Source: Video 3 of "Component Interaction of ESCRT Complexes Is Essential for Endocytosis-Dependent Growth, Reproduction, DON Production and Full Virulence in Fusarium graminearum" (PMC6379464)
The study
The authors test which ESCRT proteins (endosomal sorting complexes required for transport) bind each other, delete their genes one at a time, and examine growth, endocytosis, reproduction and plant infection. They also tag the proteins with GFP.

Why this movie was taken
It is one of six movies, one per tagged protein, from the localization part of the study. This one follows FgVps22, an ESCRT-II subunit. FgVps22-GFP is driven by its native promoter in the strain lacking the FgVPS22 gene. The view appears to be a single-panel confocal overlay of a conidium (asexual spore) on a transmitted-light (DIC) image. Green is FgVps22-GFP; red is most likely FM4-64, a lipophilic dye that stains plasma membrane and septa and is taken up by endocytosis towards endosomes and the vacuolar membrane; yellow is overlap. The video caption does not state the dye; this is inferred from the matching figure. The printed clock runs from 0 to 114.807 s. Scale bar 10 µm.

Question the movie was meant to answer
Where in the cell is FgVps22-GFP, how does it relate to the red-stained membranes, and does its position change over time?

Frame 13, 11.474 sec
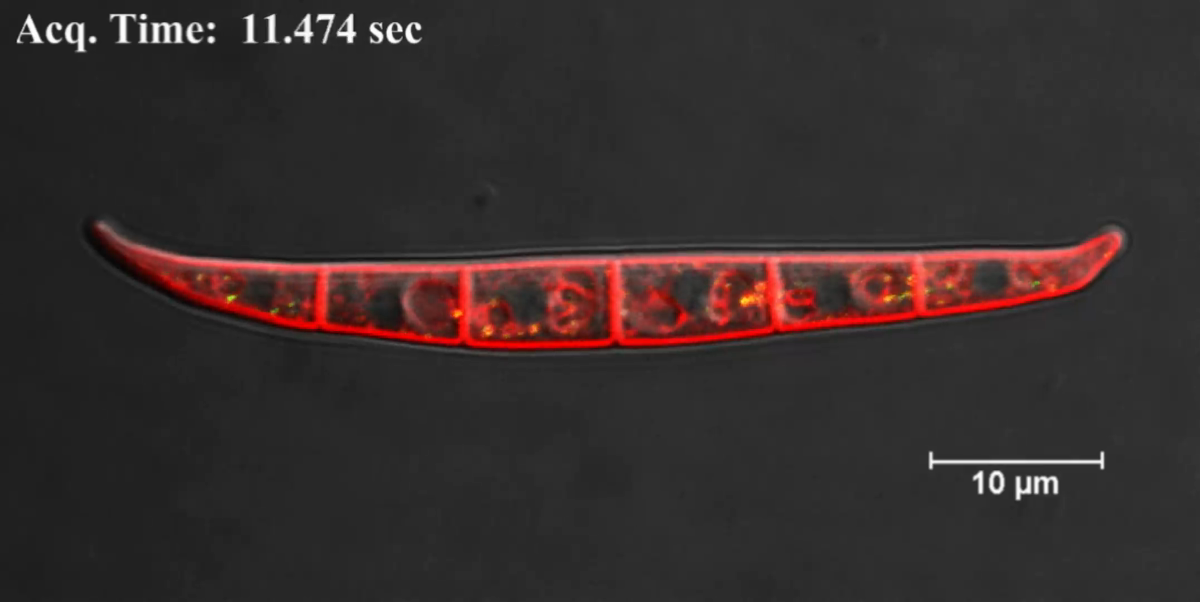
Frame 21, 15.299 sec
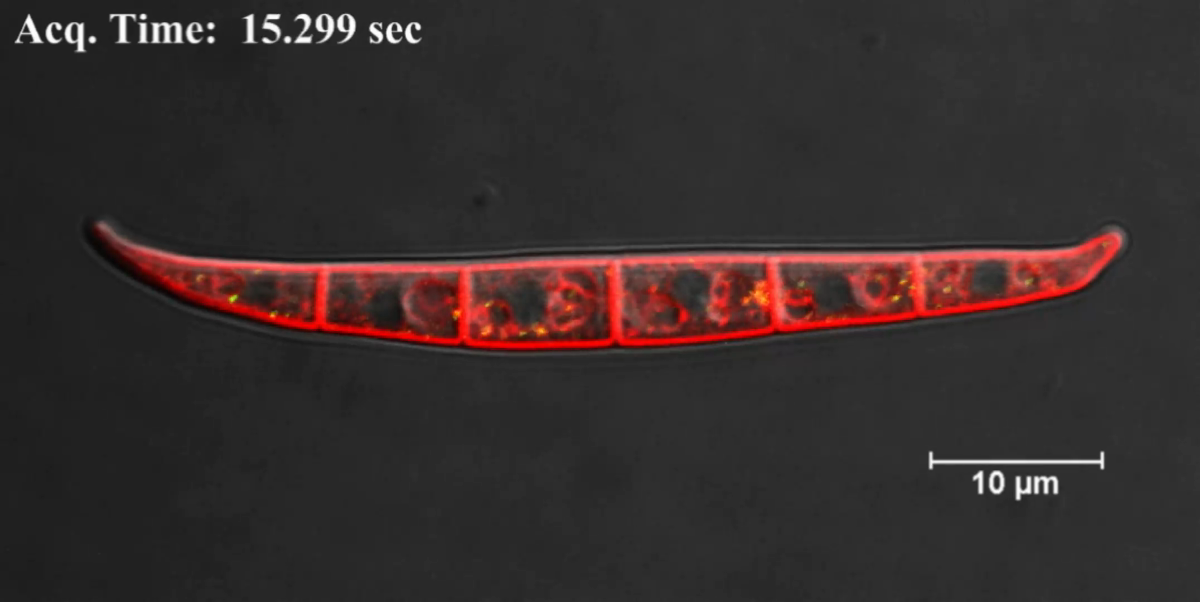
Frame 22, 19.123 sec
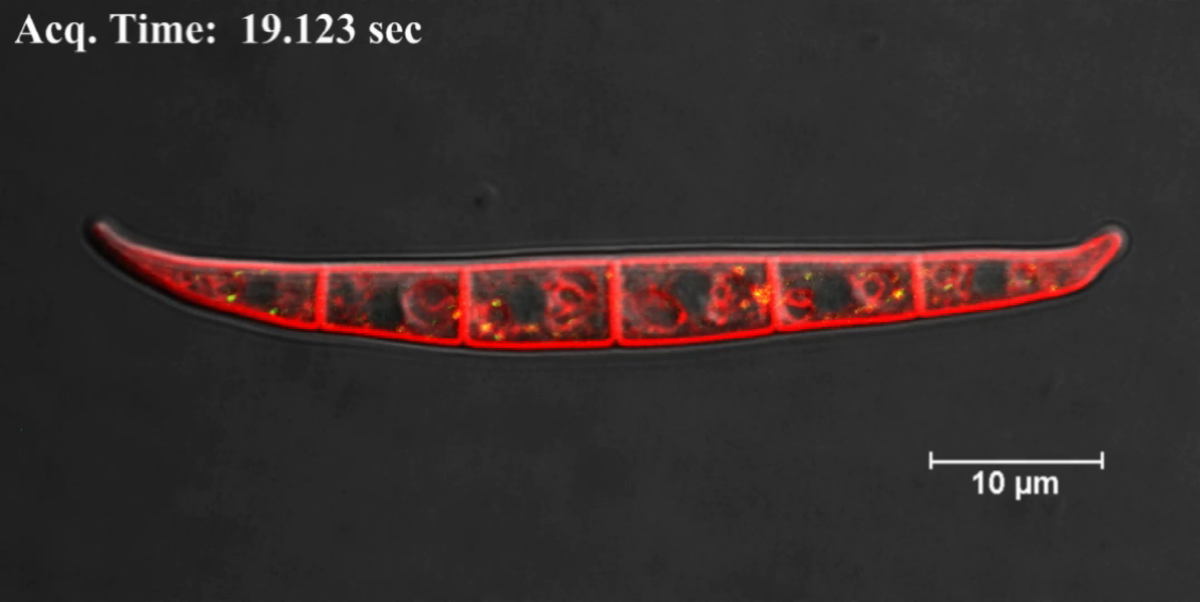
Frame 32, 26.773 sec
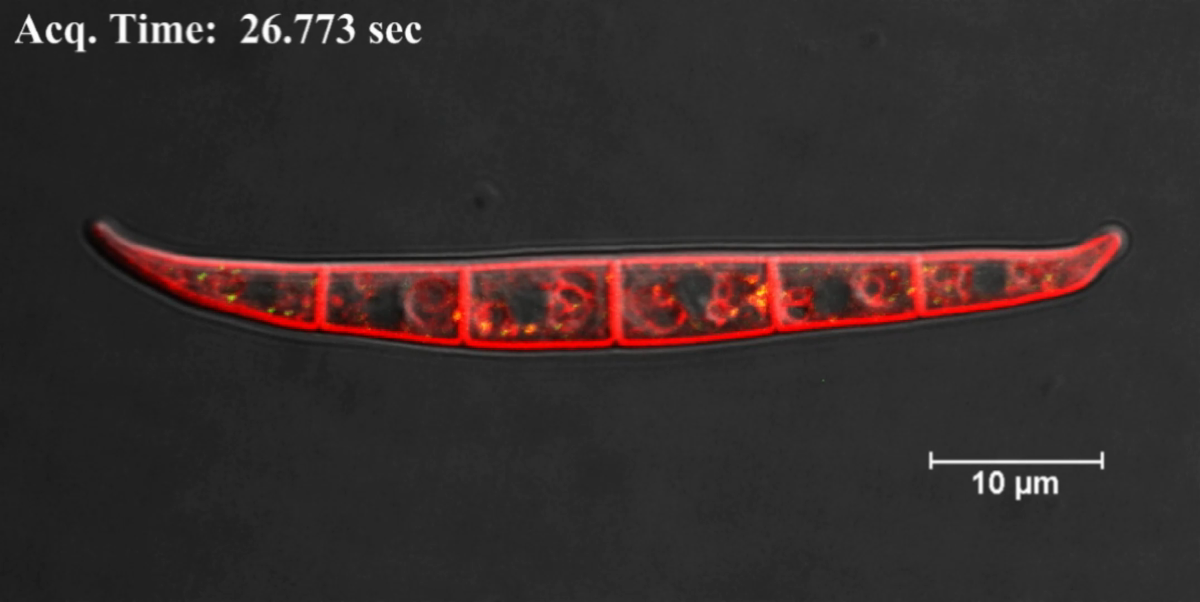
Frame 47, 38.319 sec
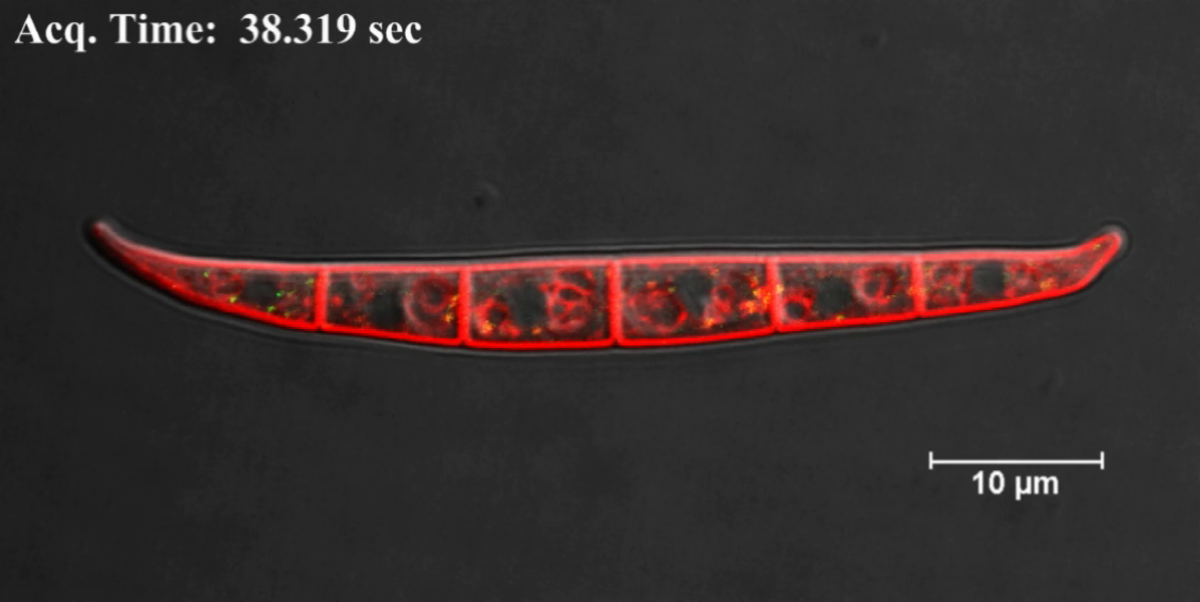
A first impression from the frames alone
A lasting Vps22 endosome hub beside one septum, whose members regroup while the site stays fixed. Seen: from about 11 s to the end, one crowded group of dye-positive Vps22 puncta tightens, splits, spreads and re-forms without leaving this corner of the cell. The rings beside it change shape, and no other cell has a group this large. Puncta also recur near the middle of four of the five septa. Established: Woronin bodies can be tethered at septal pores in other ascomycetes, and yeast late endosomes cluster near vacuoles. Inference: the septal region may capture late endosomes, making the hub a local sorting station, or endosomes may simply be squeezed between vacuole and wall. The spore is packed, so crowding is the serious rival.

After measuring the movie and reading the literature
Sorting endosomes gather near centres of spore cross-walls
In six Fusarium spores, each with a different tagged ESCRT sorting protein, the tagged spots were denser beside the middle of a cross-wall than beside its edges on 57 of 62 cross-wall faces, for a reason these movies cannot decide.

Each compartment of a Fusarium graminearum spore is walled off by septa, which in related fungi carry a central pore. The first reader noticed one crowded group of FgVps22 endosomes beside one septum. What these movies cannot test is why it is there: no pore, microtubule or other control marker was imaged, and the one anchor test available came out negative.

What is seen is a wider pattern. In six spores, one per ESCRT protein, spots were denser beside the middle of a septum than beside its edges on 57 of 62 faces. At 29 of 31 septa at least one face held a central spot in more than half the images; both faces did at 17 of 31 (counted). In this movie spots cover 7.8% of the septal-centre zone, 0.85% of the edges and about 1.2% of the interior; the other five give 5.2-9.5% against 0.9-1.9%. Red bleed-through does not explain it, and time-averaged images show it by eye.

The hub itself is real: the largest clump in the spore in 29 of 31 images, splitting and re-forming. It is not strictly fixed. It reached the septum in the first 15 s, retreated about 1.1 µm by 96 s and returned by 107 s. The rings beside it barely shifted, by a crude mask.

Several measurements weigh against a pore-anchored station. Against random lines, this movie and Video 6 miss significance (p about 0.06). In Video 6 the density does not peak at the septal centre. Compared with interior pixels of similar red intensity the excess is only about twofold in four movies, though about fivefold in two; in two movies density rises again far from septa. Clusters on opposite faces do not match in height, Video 5 shows no longer dwell, and the larger rise is in the share of pixels ever visited, as more room would give. Hyphal septa in Supplementary Figure 3 show no clear cluster. In favour of retention are the emptiness of septal corners and longer dwell in five of six movies. I put pore association and packing at about 45% each.

The source text describes mobile puncta next to vacuoles and, in the passages read, no septal clustering; Figure 7 shows such puncta unremarked. The nearest paper opened reports ESCRT-III aggregates at vacuole junctions in Aspergillus; FgBem1 marks Fusarium septal pores. The counted septal-centre position in conidia is what remains new. One spore per protein and one focal plane limit it.

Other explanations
1) Packing or geometry (about 45%). For: matched for red intensity and depth from the side wall, the excess shrinks to 1.6-2.3x in 4 of 6 movies (4.8-5.5x in Videos 1 and 2; 98th percentile); the share of pixels ever visited is what rises most; no height match across septa; in Supplementary Figure 3 GFP lies between vacuoles. In two movies density rises again 3.5-4.5 µm away (3.5% in Video 1, 4.7% in Video 4), so septa are not the only gathering places. Against: septal corners are nearly empty (0.9-1.9%), and the interior with dark areas removed is 0.9-2.2%.
2) Septal pore or microtubule-organising site (about 45%). For: central peak in the pooled profile and one-face occupancy at 29 of 31 septa. Against: both faces only at 17 of 31; no left-right match; in Video 6 the profile does not peak at the centre (3.8% at mid-width, 5.6% off-centre) and Video 5 has a second off-centre shoulder; the hub leaves the septal face around 84-100 s.
3) Optical or display artefact (under 5%): bleed-through, drift and repeats do not explain it. A thinner optical volume at cell edges may inflate the centre-edge ratio and was not tested.
4) GFP-tag aggregation as the cause of the single large hub (5-10%): Vps32-GFP forms vacuole-junction aggregates in A. nidulans. Against: the hub splits and re-forms.
5) Hub carried by the adjoining rings: no correlation, with a crude mask.

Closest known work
Nearest opened paper: PMC2884189 (searched passages), A. nidulans ESCRT-III Vps32-GFP/mRFP on motile early endosomes and in FM4-64-positive aggregates beside vacuoles and at vacuole junctions. Same: lasting ESCRT clumps beside vacuoles. Left as new: position at the centre of septa, counted over 31 septa and six ESCRT proteins, in conidia; no septal passage was returned from that paper. PMC8689521 (opened): F. graminearum FgBem1-GFP at the septal pore or centre; same site, but not endosomes. PMC10441910 (opened): F. graminearum retromer puncta in hyphae and conidia; septum only as an FM4-64 target in the passages returned; its figures were not viewed. PMC9882315 (opened): A. nidulans Woronin bodies ride early endosomes and are tethered at septa; no endosome clustering at septa in the passages read. PMC4148197 (opened): review, no match for septum or MTOC. Abstract only: PMC10823093 (A. nidulans septal pore as microtubule-organising centre), PMC5345055 (Lah tethers Woronin bodies at the pore), PMC12069525 (endocytic activity in subapical Trichoderma cells, could hold a septal observation).

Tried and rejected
Bleed-through of FM4-64 into green: same enrichment after subtraction. Drift, bleaching, duplicate frames: cannot explain it. Shared pore anchor predicting matched heights on two faces: not found (p 0.27). Hub following the ring vacuoles: no correlation, crude mask. Longer dwell at septa in every movie: fails in Video 5. Central peak in every movie: fails in Video 6. Septal excess over random lines in every movie: Videos 3 and 6 miss p 0.05. Clusters on both faces of nearly all septa: only 17 of 31 (counted). Strictly fixed hub: moved about 1.1 µm off and back. Literature searches found no report of ESCRT endosomes clustered at septal centres, in openly licensed papers only.

